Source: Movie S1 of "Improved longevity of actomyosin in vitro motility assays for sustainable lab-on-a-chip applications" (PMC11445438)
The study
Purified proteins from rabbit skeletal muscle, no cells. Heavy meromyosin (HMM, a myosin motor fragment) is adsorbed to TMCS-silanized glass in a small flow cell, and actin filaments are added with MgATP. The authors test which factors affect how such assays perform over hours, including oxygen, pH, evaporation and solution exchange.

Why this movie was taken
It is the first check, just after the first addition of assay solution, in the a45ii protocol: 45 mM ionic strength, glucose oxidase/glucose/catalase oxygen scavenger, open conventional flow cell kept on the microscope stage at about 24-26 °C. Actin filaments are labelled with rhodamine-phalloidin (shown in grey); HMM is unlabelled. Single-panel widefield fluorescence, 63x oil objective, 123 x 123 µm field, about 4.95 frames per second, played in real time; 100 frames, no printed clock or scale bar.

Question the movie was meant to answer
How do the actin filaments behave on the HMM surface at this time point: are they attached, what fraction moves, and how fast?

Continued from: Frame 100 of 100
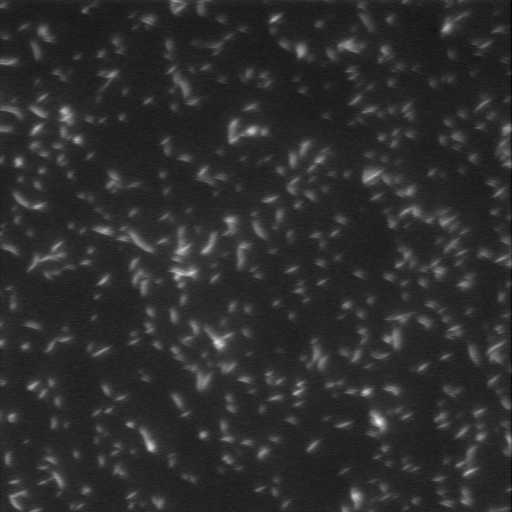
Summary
HMM heads anchored to the silanized glass bind actin, swing and release as they turn over MgATP. Each filament is thus held on the surface and slid in the direction set by its own polarity. Sliding was already under way in the first 0.8 s (frames 1–5) and continued to the end at 20 s (frame 100). Tracked filaments moved at a median of about 6.5 µm/s, mostly 5–8 µm/s, with the same median in every fifth of the movie. Filaments turned behind their leading tips, as at 8–9 s (frames 40–45), and went through crossings: one head-on pair overlapped near 5.7 s and had separated by 6.7 s (frames 29–34). Some filaments halted as compact shapes and then reopened, right of centre at about 2–4 s (frames 12–21) and left of centre at 6–8 s (frames 32–40). Another slid over a fixed spot and cleared it by 10.5 s (frames 49–53). About 50 spots were immobile at any time. At least 27 stayed throughout, including one above centre, while others were released, such as one left of centre at 9–10 s (frames 45–49). Object numbers did not fall, and the modest loss of label matches the dimming of fixed spots, so it is probably bleaching. No filament was convincingly seen to break.

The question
Most filaments are attached and moving. Frames 1–5 show the widespread movement. Automated tracking gives a median near 6.5 µm/s, and single longer filaments followed over frames 16–21, 63–70 and 77–85 give about 6.5–8.5 µm/s. Immobile spots make up roughly one in seven of about 340 resolvable objects, and they are mostly short. The spot above centre is fixed in frames 1, 21, 45, 63 and 100.

The movie answers attachment and speed well. It answers the moving fraction approximately, because crowding merges filaments and some immobile pieces later move. It shows no loss of function over 20 s. Whether this is the first check is not certain: file numbering fits the 4 h recording at least as well, and the motion itself does not decide.

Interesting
1. *Filaments pass through one another without lasting links* (frames 21–25, 29–34). HMM on this surface holds its heads on fluctuating tails, some more than 50 nm above the glass [PMC3413815], which may let one filament ride over another. Passing is well supported; the mechanism is a guess. Two-colour actin, with HMM density varied, would test for brief slowing or turning at crossings.

2. *Immobile actin is not always permanently immobile.* Pieces held for seconds were released and glided away (frames 45–49, 58–63), and new ones were captured. Nonfunctional heads are the likeliest tethers; in related assays, blocking them with unlabelled actin raised the moving fraction [PMC6494787]. Turnover is well supported, the cause is not shown. Dwell times of pinned pieces, with and without blocking actin, and releases scored for contact with a passing filament, would test it.

3. *The shortest filaments moved more slowly.* Objects under about 2.5 µm in outline had a median near 5.5 µm/s, against about 7 µm/s for those over 3 µm, with little further rise; one about 9–10 µm long moved at 6.5–7 µm/s (frames 77–85). Too few heads on the shortest pieces could explain this, as expected at reduced motor density, but earlier assays on this surface found similar speeds for short and long filaments [PMC6494787]. Confidence is moderate, because blur and pinning affect small objects most. Speed against length at several HMM densities, with sharper imaging, would test it.

